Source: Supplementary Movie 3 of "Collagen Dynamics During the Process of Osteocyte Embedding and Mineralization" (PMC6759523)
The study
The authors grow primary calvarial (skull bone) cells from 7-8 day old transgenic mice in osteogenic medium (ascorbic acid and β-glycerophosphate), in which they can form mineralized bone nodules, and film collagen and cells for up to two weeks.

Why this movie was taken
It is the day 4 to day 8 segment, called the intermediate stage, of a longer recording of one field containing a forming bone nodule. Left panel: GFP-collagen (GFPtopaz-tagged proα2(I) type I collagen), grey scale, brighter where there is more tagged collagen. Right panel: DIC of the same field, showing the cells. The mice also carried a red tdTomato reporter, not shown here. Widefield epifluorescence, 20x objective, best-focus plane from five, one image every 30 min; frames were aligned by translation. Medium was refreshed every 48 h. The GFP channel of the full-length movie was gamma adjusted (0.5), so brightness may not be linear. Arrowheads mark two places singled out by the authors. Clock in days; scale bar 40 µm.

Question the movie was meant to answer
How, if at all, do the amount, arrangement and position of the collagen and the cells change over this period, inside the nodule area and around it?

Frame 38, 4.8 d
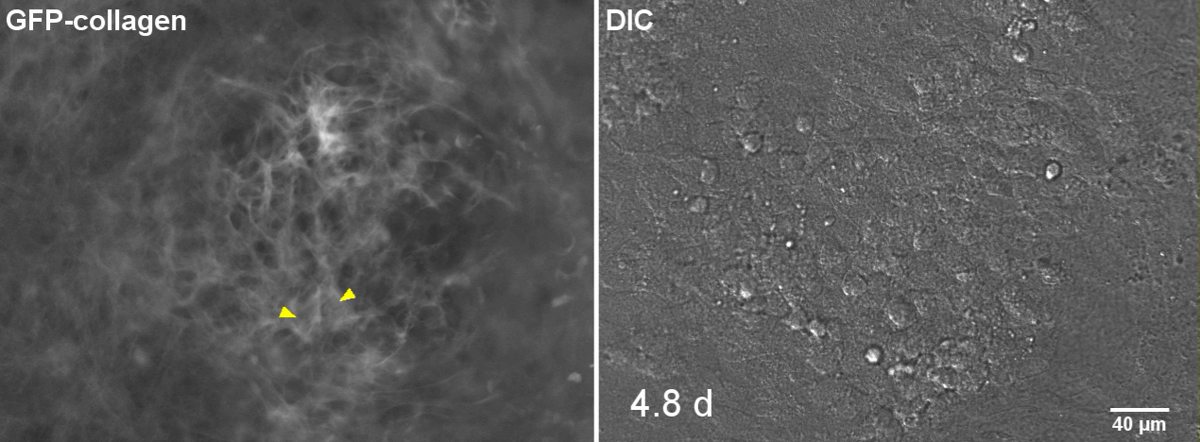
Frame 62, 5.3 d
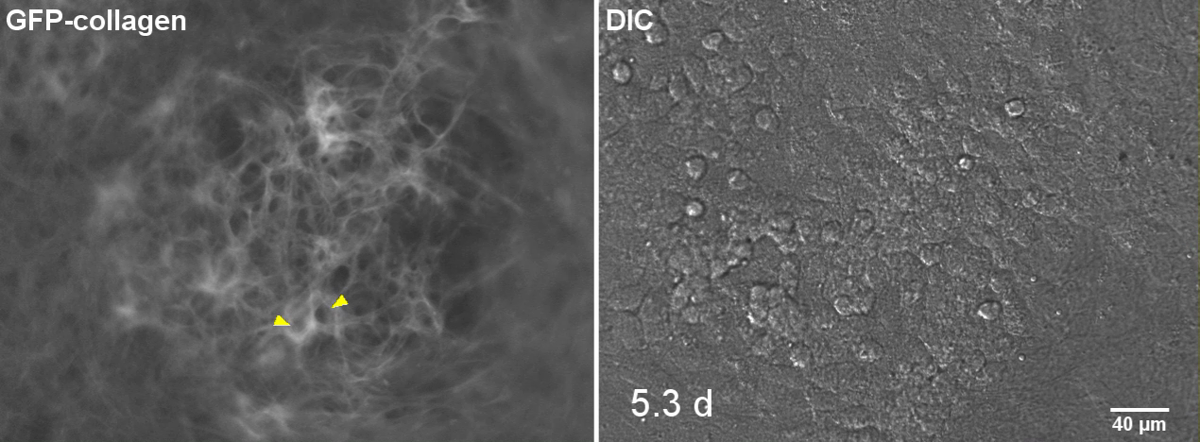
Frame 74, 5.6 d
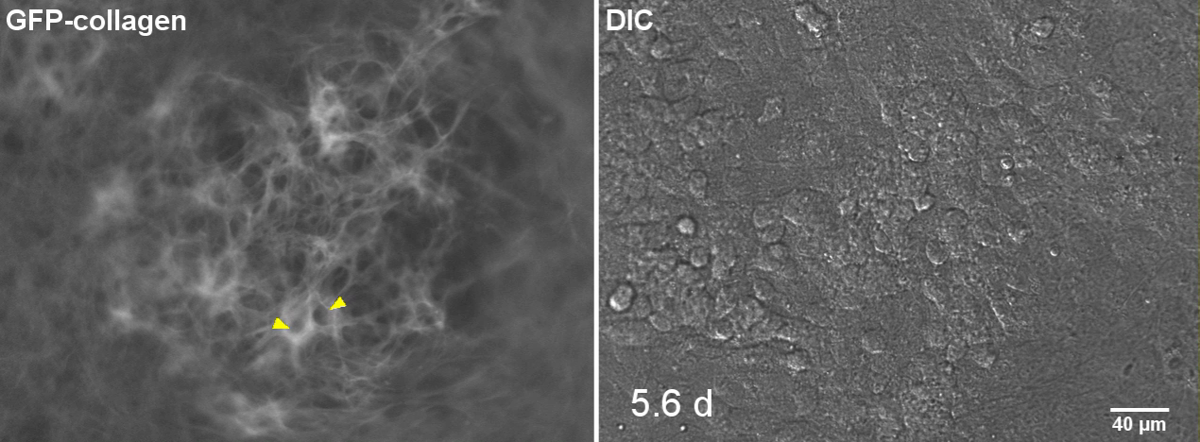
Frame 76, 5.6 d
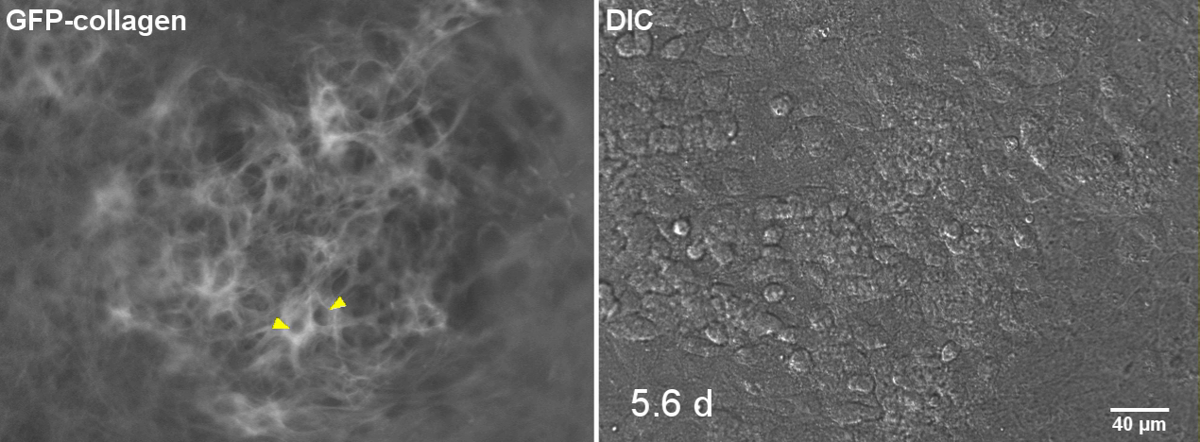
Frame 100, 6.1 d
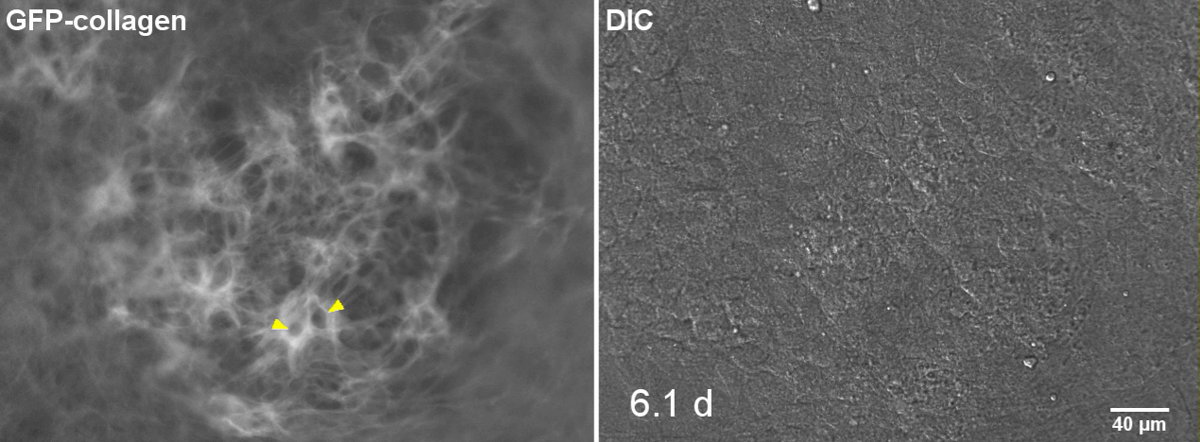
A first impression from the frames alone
Surface cells repeat a loss, rounding and flattening sequence after each probable medium change. Frames: rounded bodies vanish abruptly at 4.8 d and again at 6.9 d. Each time cobblestone relief builds over the next half day or so and then fades gradually, by about 5.9 d and 7.8 d. The layer outside the nodule stays flat. Established: medium was refreshed every 48 h, and a serum change can alter cell shape and reset circadian clocks. Inference: nodule cells may respond selectively to feeding with a delayed change in shape or adhesion. Only two cycles exist, and DIC focus could exaggerate the relief.

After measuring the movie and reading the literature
Bone-nodule cultures bulge, then flatten, after medium changes
In one filming session of bone-forming cultures, the cell layer stood out more about half a day after 8 of 9 countable medium changes and flattened again by about a day, but no one has moved the feeds or measured cell height, so the cause is unknown.

The decisive tests, moving the feeds and measuring cell height, cannot be run on these movies. What follows is association within probably one culture session.

The feeds can be placed: GFP brightness drops in one frame at Movie 3 frames 38 and 136, 49 h apart, and again near 8.9 and 11.0 d in Movie 1, as expected from a 48 h refresh.

The first reader's abrupt loss is clear at 4.8 d, when nodule texture falls by a third. At 6.9 d mainly small debris vanishes, and in Movie 5 bodies increased. Loss of loose cells is an ordinary explanation.

The delayed relief is more interesting. In the second Movie 3 cycle cells round up, peak about 13 h after the feed and flatten by 7.8 d. Counting every usable feed in five movies, relief at 8-18 h exceeded both before and 22-30 h in 8 of 9 events, 5 of 6 outside the original field. No other of 49 phases did as well. Ordinary texture gave 6 of 8, matched by 3 of 49 phases.

Several results cut against it. The first Movie 1 cycle fails on ordinary texture because relief was already high. That earlier relief built with no feed. Movie 5 fails at 6.87 d. A detrended test was null in each movie. The counting windows were chosen after seeing the data, and shared brightness steps suggest a common session.

Nodule selectivity is not general. Movie 3's second cycle favours bright collagen, but its first does not, and in Movie 9 the gain was equal off nodule while the loss was confined to it. Focus is an incomplete explanation, since GFP detail does not follow the cycle, but it remains possible. Flattening after the first cycle took 2-3 h, not a gradual fade.

The authors already report 48 h collagen and tdTomato steps, and attribute the collagen spikes to fresh ascorbate. Ascorbate depletion is a weaker trigger for the relief because imaging used the stable phosphate form. Their Figures 2A, 4A and 5A contain bumpy and flat stages without comment. The nearest paper opened, PMC9664540, shows reversible cuboidal-to-flat change on nodules through maturation and drug treatment. Only the timing after routine feeding is left as new. It is a modest, practical point: hours since feeding may affect how a nodule looks. Trigger, mechanism and real cell height are untested.

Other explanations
1. Development coinciding with feeds, about 0.15. For: relief builds d3.3-4.8 without a feed. Against: the same phase across different days, a check.

2. Focus or plane choice, about 0.15. For: five planes, best-focus or manual; Movie 5 at 6.9 d looks like debris or refocus. Against: a build-up over hours; GFP fine detail rises steadily in cycle 1 and changes by only a few percent in cycle 2; flat cells keep sharp outlines. Not excluded without z-stacks.

3. Wash-off of loose cells. Explains the 4.8 d loss (1 of 2 in Movie 3), not the delayed relief.

4. Session-wide instrument event tied to handling. Intensity steps are shared between movies. Delays of 12-19 h make it less likely; not excluded.

5. Fresh ascorbate as the trigger. Weakened, not excluded: imaging used the more stable ascorbate phosphate. Serum, glucose and pH are untested.

6. Synchronised mitosis. Cobblestone clumps last many frames, longer than mitosis usually does; mitoses were not counted.

7. Circadian resetting. Not tested; no evidence.

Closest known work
Nearest: PMC9664540 (opened in part). Calvarial osteoblasts on nodules go from cuboidal to flat over days, those outside do not, and a GSK3beta inhibitor makes flat cells cuboidal again. Same: reversible shape change on nodules. Differs: slow and drug-driven; no feeding response in the passages read.

PMC6759523 (source, opened in part): 48 h media-linked collagen and tdTomato steps. Differs: no shape cycle in what was read.

PMC3458846 (opened in part): ascorbate sends procollagen to the Golgi by 4 h and outside by 6-8 h; no shape change found in the passages read.

PMC8860094: abstract only.

Left as new: the timing of layer relief after routine feeds. Searches found no direct precedent but cover titles and abstracts only.

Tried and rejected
Bright-object counts were confounded by debris. The first detrended phase test was null per movie, and its feed at 2.75 d was assumed. The area-fraction measure saturates in Movies 1 and 10 and included Movie 10's frozen end; replaced by the clipped median with movies truncated. Movies 11-14 have no DIC by legend; Movies 2, 4, 6 and 8 not opened (2 and 4 are segments of Movie 1, 6 is intravital). Cross-correlation did not match V9 to V10 (0.02); adjoining fields not excluded.

